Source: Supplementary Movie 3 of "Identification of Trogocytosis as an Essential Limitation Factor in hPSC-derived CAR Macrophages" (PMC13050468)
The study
The authors make macrophages from human induced pluripotent stem cells, with or without a chimeric antigen receptor (CAR) against the T-cell surface protein CD5, and test how they act on CD5-bearing tumour cells.

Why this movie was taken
It appears to be the control without CAR. The supplement labels two legends "Movie S2"; by file order the second one fits this file, but this is not certain. Macrophages without the CAR (iMACs), overexpressing GFP (green), are co-cultured with K562 human leukaemia cells expressing a CD5-mCherry fusion (red, marks the CD5 protein). The frames show one field, with fluorescence over a transmitted-light image. The methods, written for the CAR macrophages, give a 1:1 cell ratio, 37 °C, and a fixed confocal plane every 30-60 s; the exact interval and total duration for this movie are not stated. No clock is printed. Scale bar 10 µm.

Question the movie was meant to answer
How, if at all, do macrophages without the CAR behave towards CD5-mCherry tumour cells, and what happens to the red signal over time?

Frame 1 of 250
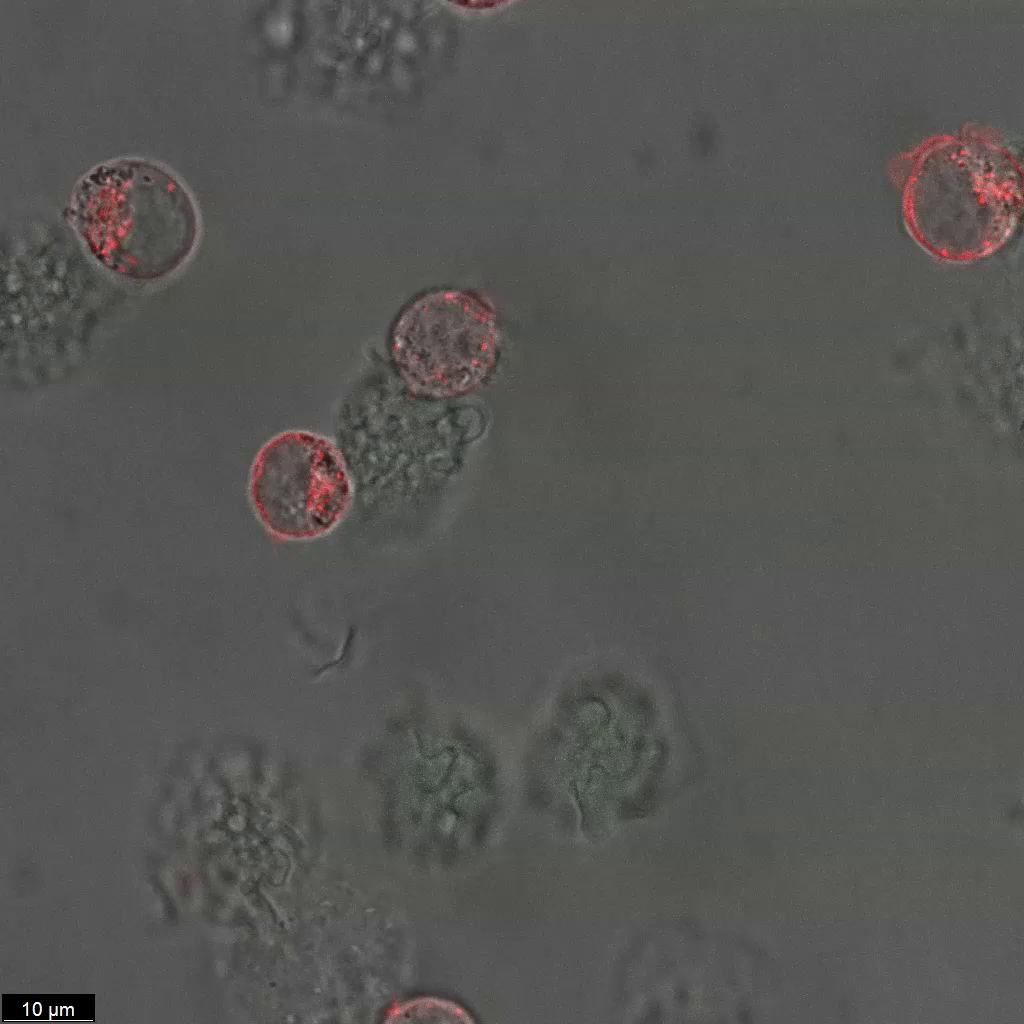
Two cell types share this dish: K562 leukaemia cells carrying CD5-mCherry, and iPSC-derived macrophages without the anti-CD5 receptor. Macrophages generally probe neighbours with membrane ruffles and, when activating receptors outweigh inhibitory signals, wrap actin-driven membrane around a target to engulf it whole or nibble off pieces (trogocytosis). Without the CAR, CD5 should not itself trigger this, so the movie probes the baseline: innate contact, uptake, or CD5-mCherry changes unrelated to the CAR.

The K562 cells look intact, round and about 12 µm across. CD5-mCherry outlines the plasma membrane in several and also fills puncta crowded beside a clear area that is probably the nucleus, consistent with Golgi and endosomal pools. The balance varies: one cell has mostly internal signal, while another extends CD5-bearing membrane folds. So internal puncta exist at the outset and cannot alone be read as a response to macrophages.

The macrophages are granular, vacuolated and ruffled, with GFP barely detectable in most; I identify them mainly by texture. One already touches two K562 cells, yet both keep their round outlines, with no evident cup around them. A faint mCherry spot at another macrophage could be earlier uptake or out-of-focus material.

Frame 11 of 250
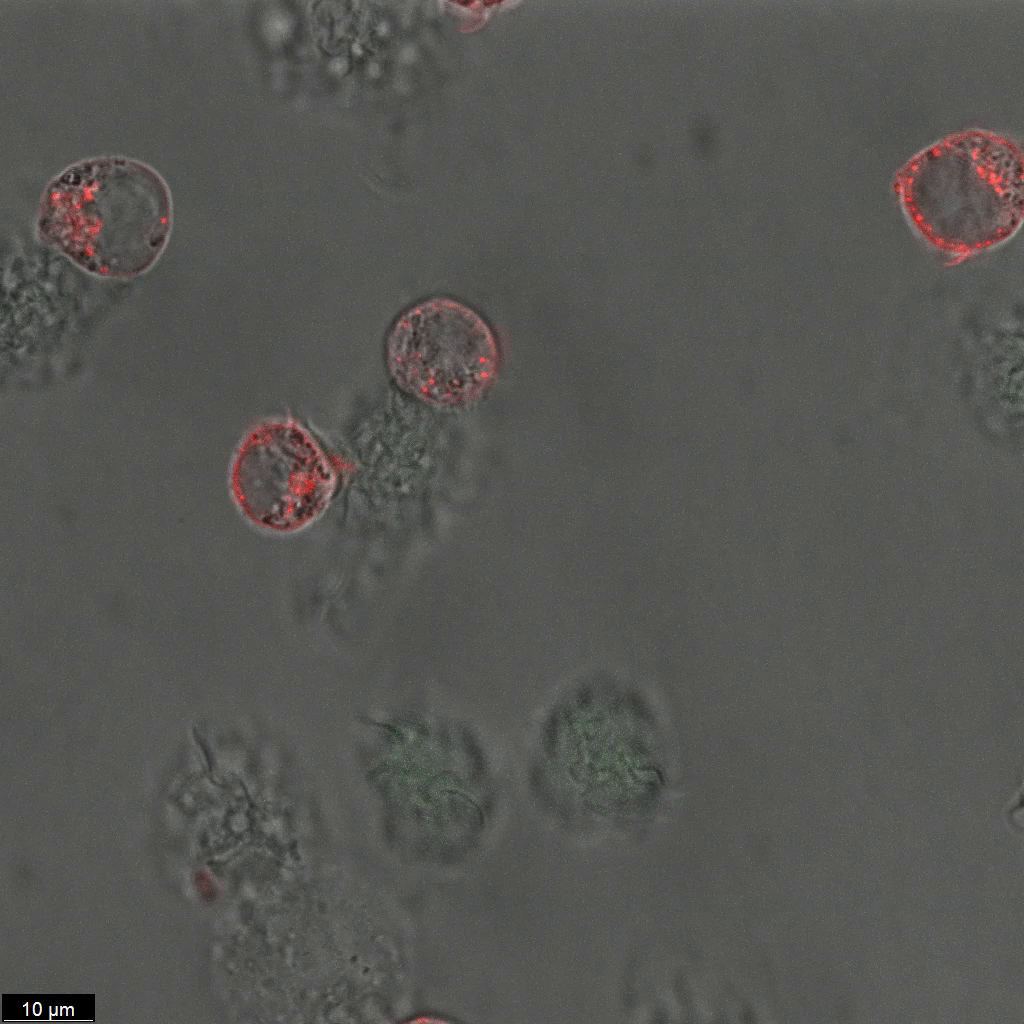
The macrophage without CAR is holding onto one K562 neighbour without engulfing it. That K562 cell has shifted about 2 µm away, yet its contact side is now drawn into a point, with CD5-mCherry-bearing membrane reaching the macrophage's edge. This suggests adhesion under tension, or an active K562 protrusion. It could also be the start of trogocytosis, but no separated CD5 fragment is visible inside the macrophage. The second K562 cell it touches stays round, so contact alone does not commit the macrophage to uptake.

Away from this contact, the K562 cell with CD5-bearing folds has lost most of them and rearranged its edge, showing that these cells remodel their membrane on their own. The mCherry spot at the lower macrophage is now more compact and distinct, which favours a real object, though not necessarily an internal one.

All cells look identical through frame 8 and then change together, so held images probably hide the true speed.

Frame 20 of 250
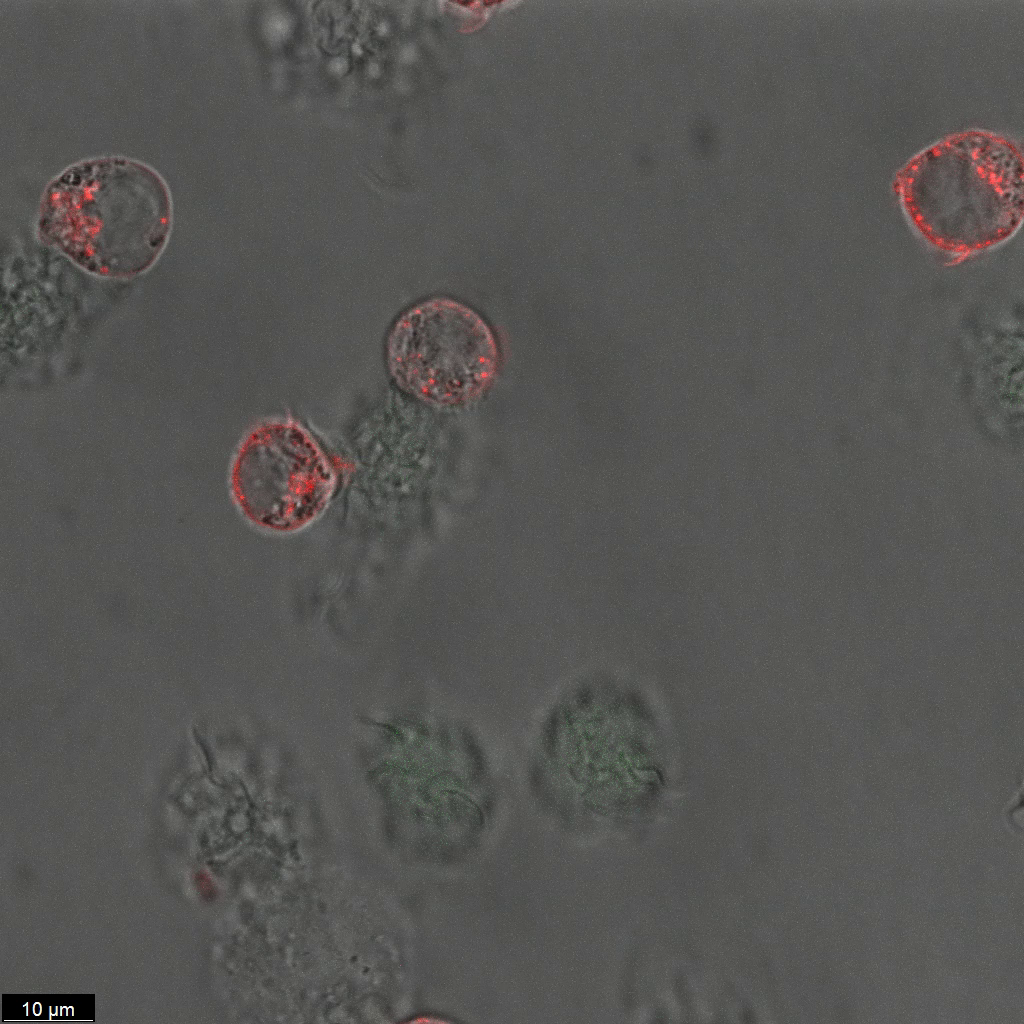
The cells show no new behaviour over this interval: the macrophage still meets the pointed, CD5-mCherry-bearing edge of one K562 cell, the second K562 partner stays round, and neither is being enclosed. No CD5 fragment has separated into the macrophage.

This should not be read as a stable or stalled contact. The CD5-mCherry puncta inside the K562 cells keep the same arrangement, as do the macrophage ruffles and granules. In living cells at 37 °C, endosomes and ruffles usually shift within seconds to a minute, so these frames most likely repeat a single recorded time point, as the opening frames did. The interval therefore says nothing about how long the contact lasts, and leaves tethering, a K562 protrusion and early trogocytosis all open. What would separate them is whether the point next retracts, persists or sheds a CD5-bearing piece.

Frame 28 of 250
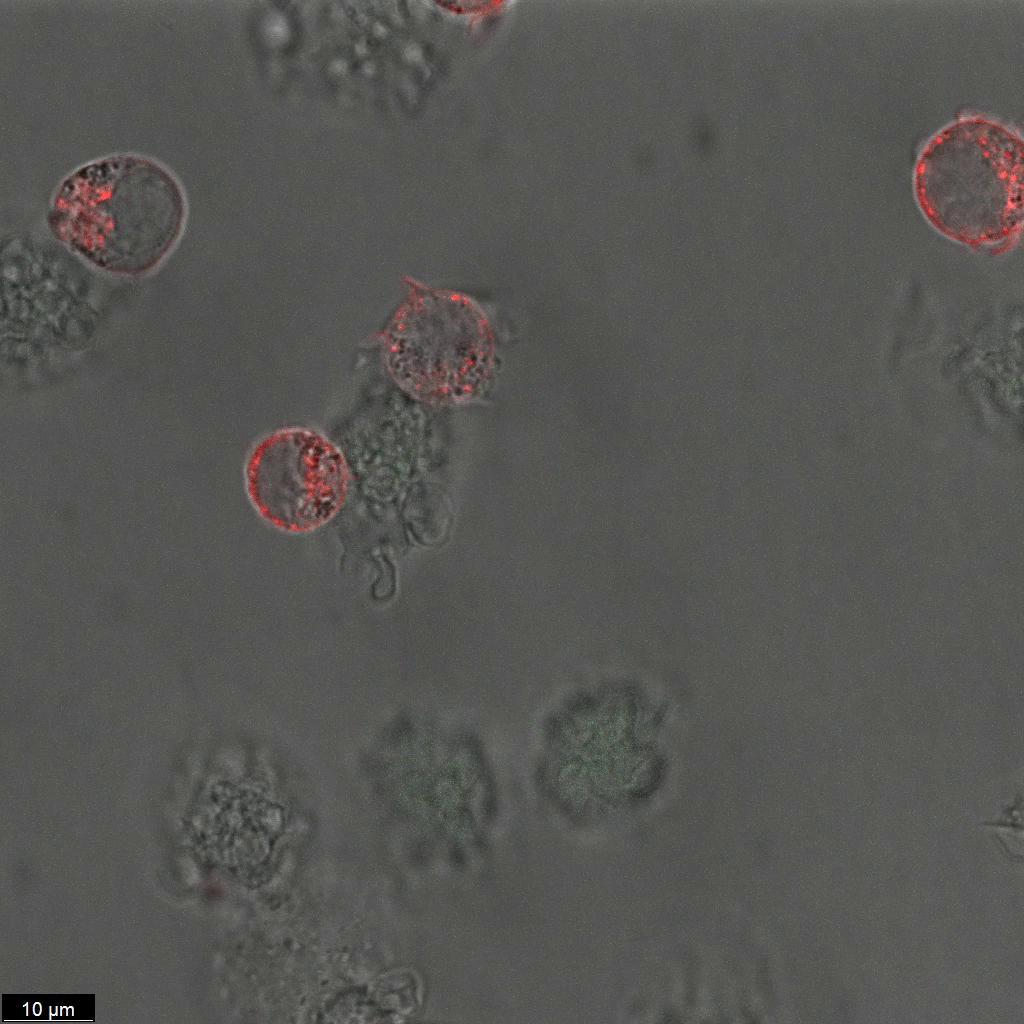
The macrophage without CAR keeps its grip on both K562 neighbours but has still not enclosed either. The K562 cell that was drawn into a point has rounded up again and now sits flush against the macrophage, about 1.5 µm closer. Its pointed, CD5-mCherry-bearing membrane has therefore retracted or been drawn into the contact, which fits a reversible tether or K562 protrusion better than progressive engulfment. No distinct CD5 fragment is visible inside the macrophage, though a very small bite could be missed in one confocal plane.

The second K562 partner has put out CD5-bearing spikes, the clearest on the side away from the macrophage. These are probably its own actin-driven protrusions. The macrophage, meanwhile, extends a curled lobe away from both partners, so its motile membrane is not concentrated into a phagocytic cup.

The mCherry spot at the lower macrophage is blurrier and fainter, at the cell's margin, so it has probably moved out of focus; this weakens the case for uptake. All these changes came in one step, then the images held.

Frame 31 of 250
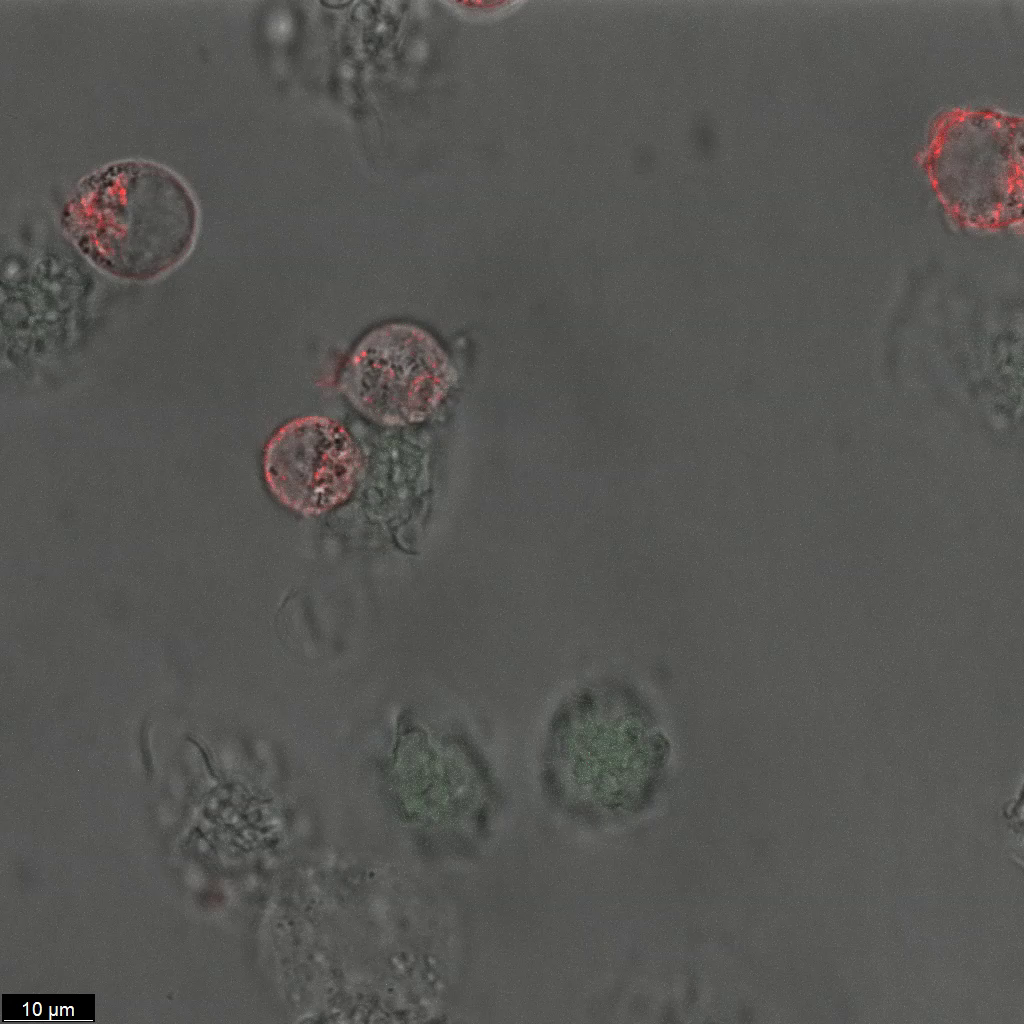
The macrophage without CAR has gathered its two K562 partners together without engulfing either. The spiky K562 cell has moved about 5-6 µm and the other about 2 µm, so they now sit almost side by side at one end of the macrophage. Over the same step, the macrophage has withdrawn its curled lobe and become more compact. Actomyosin contraction pulling on adhered cells would explain this, though the K562 cells' own movement or drift could contribute.

The spiky K562 cell has lost its longest protrusion but keeps a CD5-mCherry tuft facing away from the macrophage, and a CD5-lined ring about 3 µm wide now appears inside it. The ring may be a vacuole or a membrane fold; it lies within the K562 cell, so it is not macrophage uptake. Weaker rim signal there may reflect a changed focal level rather than CD5 loss.

The distant K562 cell at the field's edge has become angular and CD5-rich at its ruffles, again without obvious macrophage contact.

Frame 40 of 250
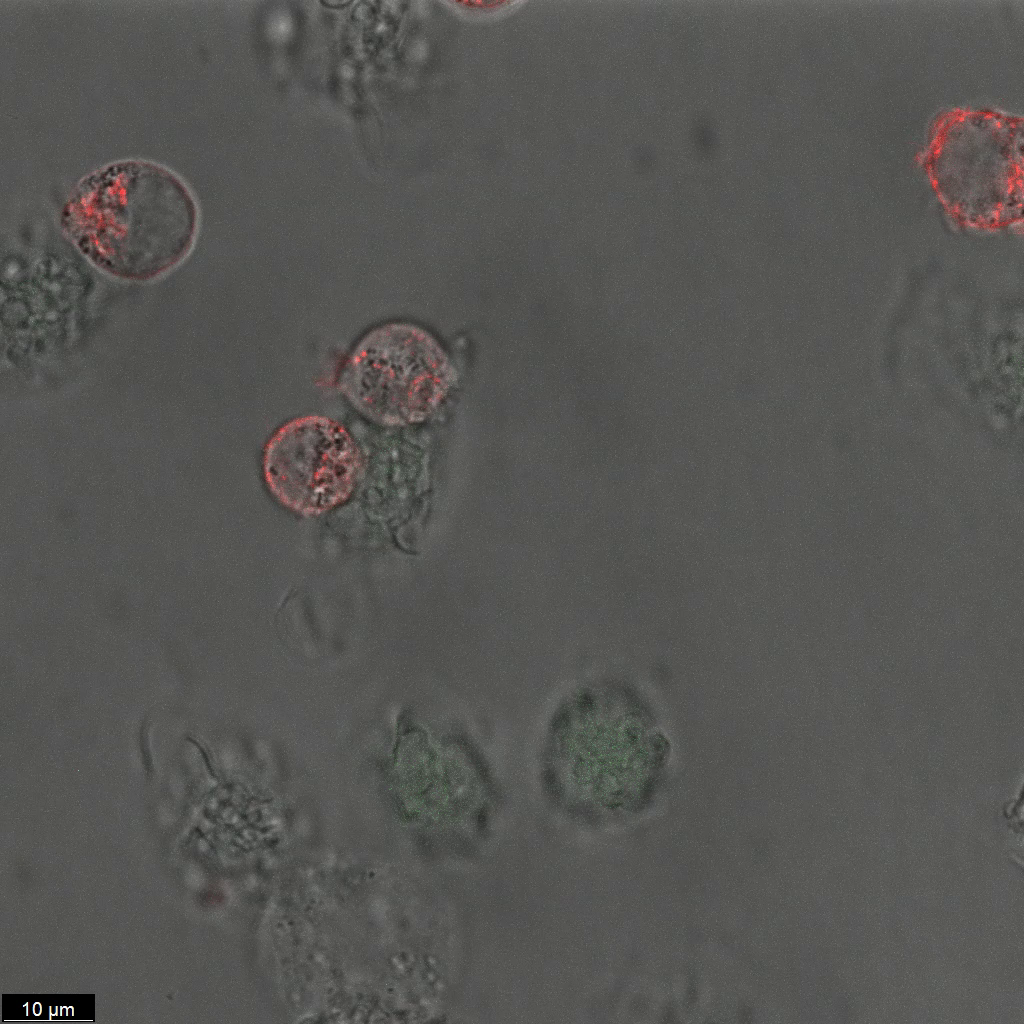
The macrophage without CAR shows no new behaviour here: both K562 cells remain against its end, round and unenclosed, and no CD5-mCherry piece has passed into it. The CD5-lined ring, the tuft facing away from the macrophage and every internal punctum keep their exact arrangement, so this is again almost certainly one recorded time point held on screen. It therefore does not show that the ring is a lasting vacuole or that the grip is stable.

The changes so far have come about every ten frames, so the whole movie probably contains only about 25 time points. If the 30-60 s interval applies here, the spiky K562 cell's earlier 5-6 µm shift means at least 5 µm per minute. That is faster than macrophages usually crawl, so it better fits a loosely attached cell being pulled by a retracting lobe, or rolling or drifting, unless the true interval was longer.

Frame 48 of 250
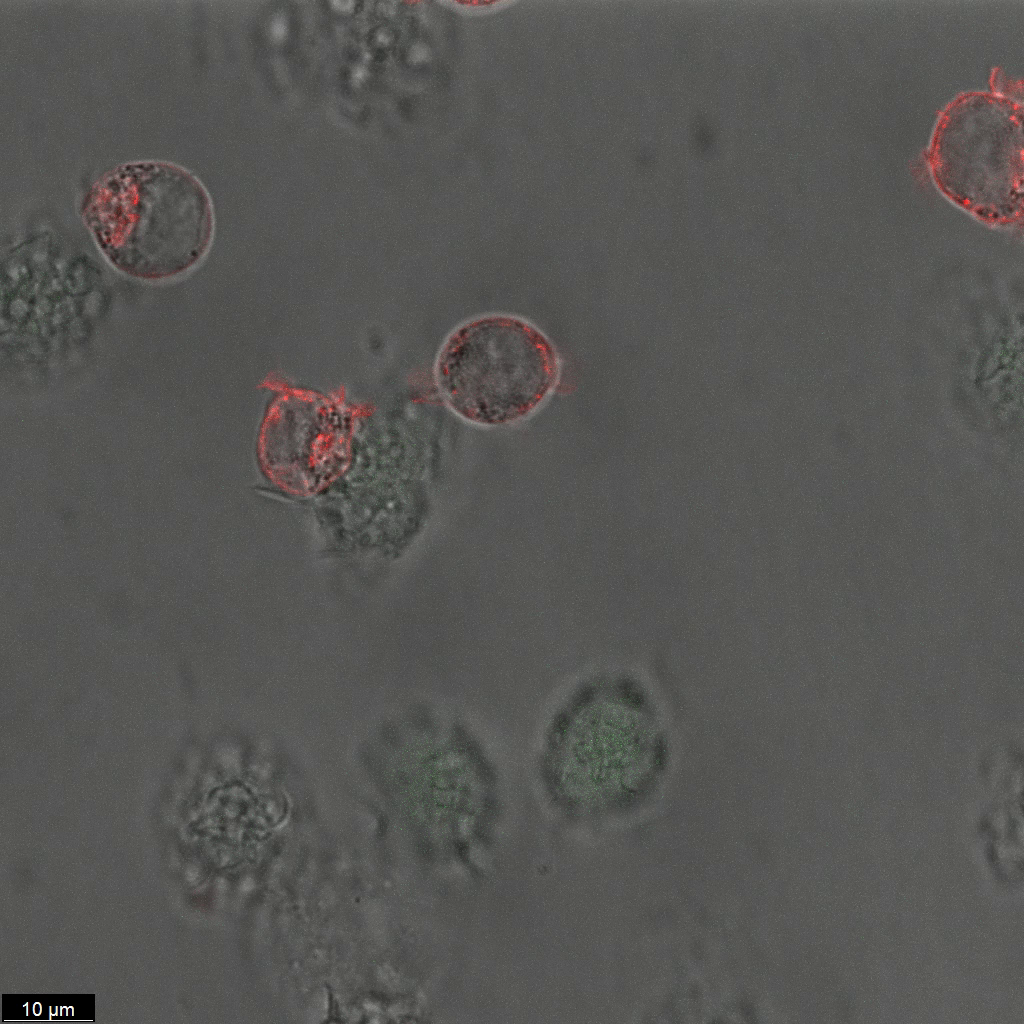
The macrophage without CAR appears to have let one K562 cell go whole while keeping hold of the other. The spiky K562 cell, if it is the same cell across this single step, has moved about 11 µm and its round body now lies clear of the macrophage. A faint CD5-mCherry process still points back to the macrophage's edge. It may be a last tether or a free protrusion, since similar wisps extend from the opposite side. This favours weak adhesion, with the K562 cell rolling, drifting or pushing off, and weakens my idea that macrophage retraction drives these fast shifts. Its internal ring is gone and CD5 now lines the rim, so the ring was transient or lies at another focal level.

The retained K562 cell has lost its round outline and raised CD5-rich ruffles, some over the macrophage. These could be its own protrusions or membrane pulled at the contact, but no cup or detached CD5 piece is visible. The distant K562 cell also makes new spikes without obvious contact, so ruffling need not be a response to the macrophage.

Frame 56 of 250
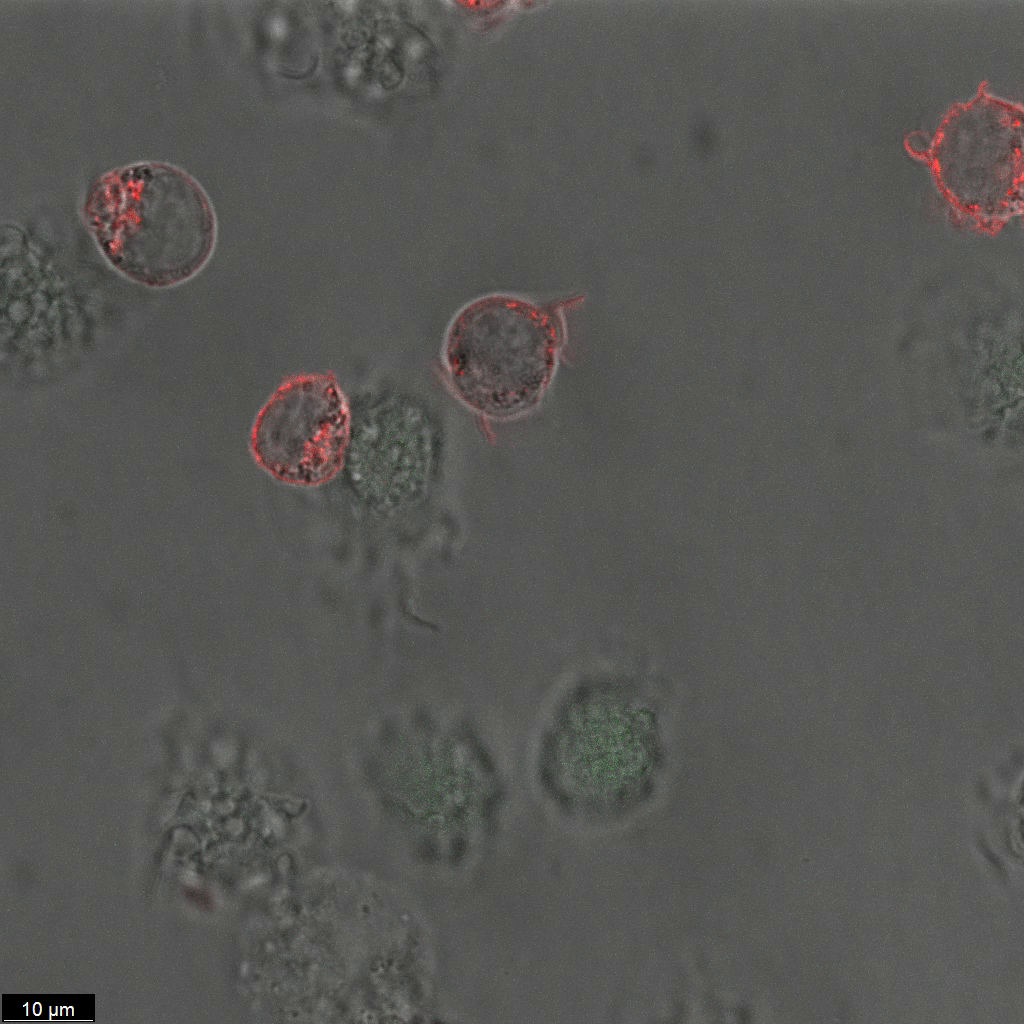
The macrophage without CAR now presses against its retained K562 partner along a broad, nearly straight face, yet is not wrapping it. That K562 cell has withdrawn its CD5-mCherry-rich ruffles and is smooth again, so they were transient protrusions, not an advancing cup or torn membrane. Its internal CD5 puncta still crowd toward the contact, as they did before; none has appeared inside the macrophage.

The macrophage has shifted its granular body about 3 µm toward the K562 cells and spread thin, curled lobes away from them, probably exploratory ruffles or trailing membrane.

The released K562 cell has moved only 1-2 µm more and its processes now point elsewhere, with none clearly bridging to the macrophage. The earlier process was therefore either a tether that broke or a free protrusion. The distant K562 cell has made a CD5-lined loop, apparently unaided.

At the lower macrophage, the mCherry spot is distinct again at the margin, so it is a persistent object whose focus varies; whether it is internalised remains unclear.

